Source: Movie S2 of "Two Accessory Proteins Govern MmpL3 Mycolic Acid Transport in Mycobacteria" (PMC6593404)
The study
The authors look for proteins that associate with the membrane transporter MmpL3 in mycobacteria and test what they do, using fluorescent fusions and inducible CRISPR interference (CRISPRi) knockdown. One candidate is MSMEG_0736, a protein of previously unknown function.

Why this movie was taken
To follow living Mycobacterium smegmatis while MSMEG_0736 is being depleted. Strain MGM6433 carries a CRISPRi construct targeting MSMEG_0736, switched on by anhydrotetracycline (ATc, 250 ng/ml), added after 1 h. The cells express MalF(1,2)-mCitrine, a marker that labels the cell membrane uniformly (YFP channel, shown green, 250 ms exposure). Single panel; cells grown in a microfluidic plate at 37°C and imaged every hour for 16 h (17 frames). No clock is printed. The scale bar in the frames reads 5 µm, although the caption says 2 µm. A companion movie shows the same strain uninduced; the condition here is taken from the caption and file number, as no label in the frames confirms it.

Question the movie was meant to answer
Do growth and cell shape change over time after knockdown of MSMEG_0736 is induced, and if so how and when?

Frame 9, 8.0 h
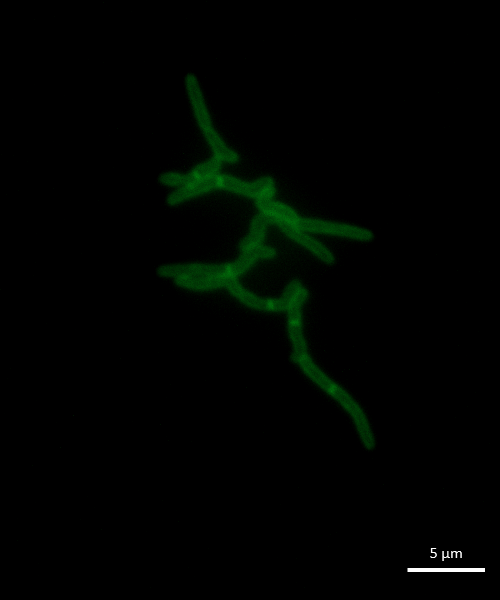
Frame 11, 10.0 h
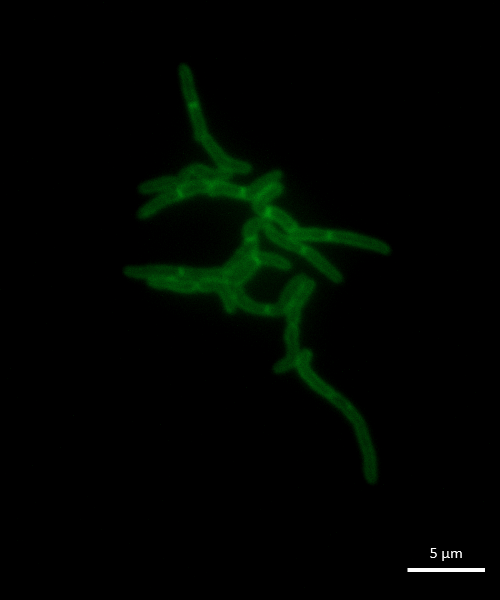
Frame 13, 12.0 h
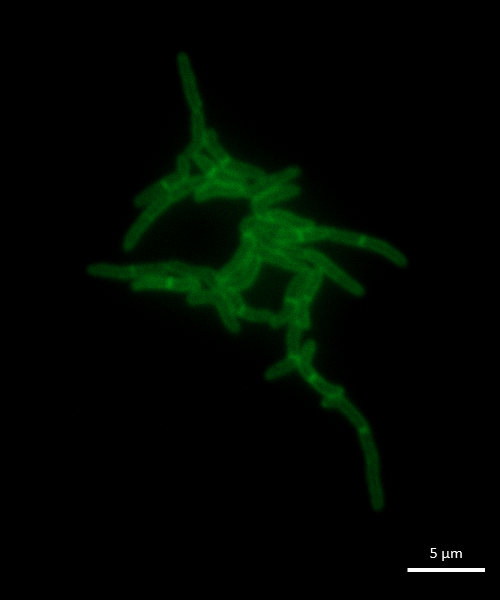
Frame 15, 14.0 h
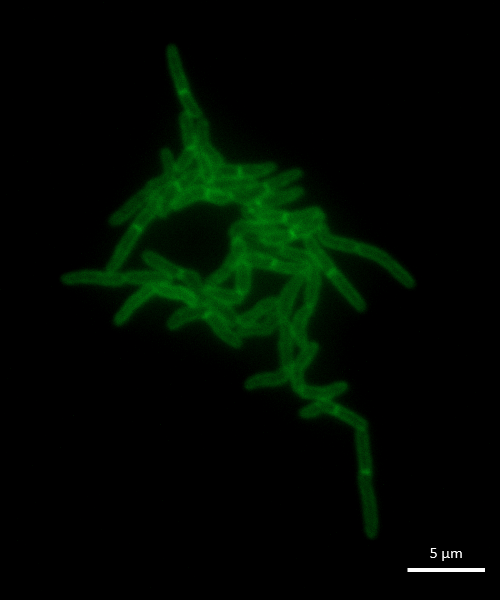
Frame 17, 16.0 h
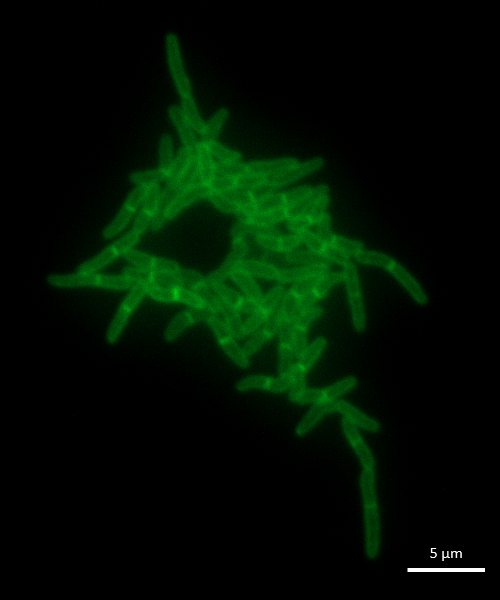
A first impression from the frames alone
Cells septate at progressively shorter length while division continues, so septation outpaces elongation late after induction. Seen: early cells carry their MalF-mCitrine band at about 7-9 µm (one exception near 5 µm), while at 14-16 h most exposed banded cells are about 4-6 µm, and the lowest tip cell has bands in both daughters. Earlier notes put late uninduced cells at about 6-8.5 µm. Growth has eased but not stopped. Inference: loss of MSMEG_0736 limits polar envelope insertion before it limits the division clock, giving miniaturised cells rather than arrest or filaments. Crowding or nutrient limitation could also shorten cells.

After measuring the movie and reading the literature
Depleted cells elongate slower, divide somewhat shorter
As this protein is depleted, the bacteria lengthen more slowly but keep building cross-walls, so division length fell clearly in two of five followed lineages (about 9 to 6 and 7.5 to 5 micrometres) and slightly or not at all in three; the paper already shows the short cells, and later work describes the same "reductive division" for partner proteins.

Mycobacteria lengthen at their poles and divide by a cross-wall, seen here as a bright membrane band. The claim is that cells losing MSMEG_0736 (TtfA) divide at ever shorter length because septation outlasts elongation.

First, what could not be tested: there is no ATc-treated non-targeting movie, no complementation and no wall dye. The key timing test went against the strong claim in most lineages.

I followed five lineages of the one induced clone. Two shorten clearly: the bottom chain from 8.9 to 5.9 µm and the left arm from 7.5 to 5.2 µm. Two shorten slightly: the top cell, 5.8 to 4.8 µm, nearly flat after its first division, and the right arm, 5.9 to 5.1 µm. The upper-left lineage is unchanged within error. In the uninduced movie 0 of 2 lineages show clear net shortening; one lengthens from 6.6 to 9.3 µm. The pooled early-late contrast rests on the bottom chain, since without it p goes from 0.02 to 0.44. Pooled uninduced cells also fall, 8.7 to 7.0 µm.

Elongation roughly halves in the two induced lineages where it was measured, to 0.77 and 0.54 µm/h, while uninduced tip cells grow at 1.6-2.0 µm/h. Band intervals do not lengthen in three of five induced lineages, but reach 4 h in the top and left ones. Thus clear shortening at an unchanged interval is seen in one of five. In the top lineage septation slowed together with elongation, keeping added length constant.

The best explanation is gradual loss of elongation with division continuing, that is, reductive division. Slower elongation and continued septation are seen; reduced polar envelope insertion is untested. Crowding is a poor rival because the uninduced field is denser (660 against 205 µm2).

The source paper already reports short cells (2.88 versus 6.00 µm, Fig 2F) and proposes a role in elongation. The passages read do not give the generation-by-generation course. It speaks of arrest, whereas this colony still doubles its area about every 4.6 h at 12-16 h. The nearest paper, PMC9678360, describes reductive division after loss of the MmpL3 partner PgfA, with mmpL3 knockdown giving the same shortening; PMC7647400 shows short cells on knockdown of mmpL3 and other wall genes.

What is left is a new case of a known process, uneven between lineages. A lineage-dependent departure from the constant-added-length rule (PMC5506092) rests on one lineage of each kind at hourly sampling, and needs many colonies and an ATc-treated non-targeting control.

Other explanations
1. Crowding, nutrient limitation or colony age: ~10%. Against: the uninduced field is more crowded (660 vs 205 µm2 at 16 h), is under perfused medium, and 0 of 2 lineages shorten. For: pooled uninduced banded cells do fall, 8.74 (n=3) to 6.99 µm (n=7).
2. Lineage sampling: ~10% as sole cause of the within-movie trend. For: pooled p goes from 0.02 to 0.44 without the bottom lineage, and 3 of 5 lineages were already near 6 µm. Against: two lineages shorten by 2-3 µm, about 8-10 times the tracing SD.
3. ATc or dCas9 effect independent of target: ~5%. The non-targeting strain grows normally with ATc (Fig 2B/C). But Fig 2F labels its control NT(-ATc) while the caption says both strains were induced, so cell length under ATc alone is not cleanly excluded.
4. Old cross-walls mistaken for new ones: low in tracked lineages, where band, V-kink and new band follow each other; unresolved in the core.

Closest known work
Nearest: PMC9678360 (opened): depletion of PgfA, another MmpL3 partner; M. smegmatis cells 'stopped elongating but continued to divide (reductive division)' and widened, birth length plotted over time; mmpL3 knockdown gives the same, 'progressively shorter and wider', with less polar incorporation. Same process and pathway; the protein differs, and here elongation only slows within 16 h. Left as new: the hourly course for TtfA and its unevenness between lineages.
PMC6593404 (source, opened): same strain and movie, short cells and an elongation role; no generation timing in the passages read.
PMC7647400 (opened): ponA1, aftA, inhA and mmpL3 knockdown shorten cells; the passages returned do not mention ttfA.
PMC5506092 (opened): M. smegmatis adds a constant length per generation; the top lineage here fits this, the bottom does not.
PMC6656915 (opened): MmpL3 interactome; no ttfA shape data in the passages read.

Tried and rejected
Skeleton length as a growth measure: rejected, the dense core merges. Area growth in the control is inflated by cells entering the field, so tip-cell elongation was measured too. Pooled early-late test: not relied on, it collapses without the bottom lineage. Top cell as clear support: rejected. All-cell septum counts: not attempted, the core overlaps. Scale: both movies carry the same 77 px bar, so the comparison does not depend on the 2 versus 5 µm discrepancy. Width rises from ~0.84 to ~0.98 µm in induced cells, but uninduced cells also read 0.84-0.98 µm at 14 h, so widening is not claimed.

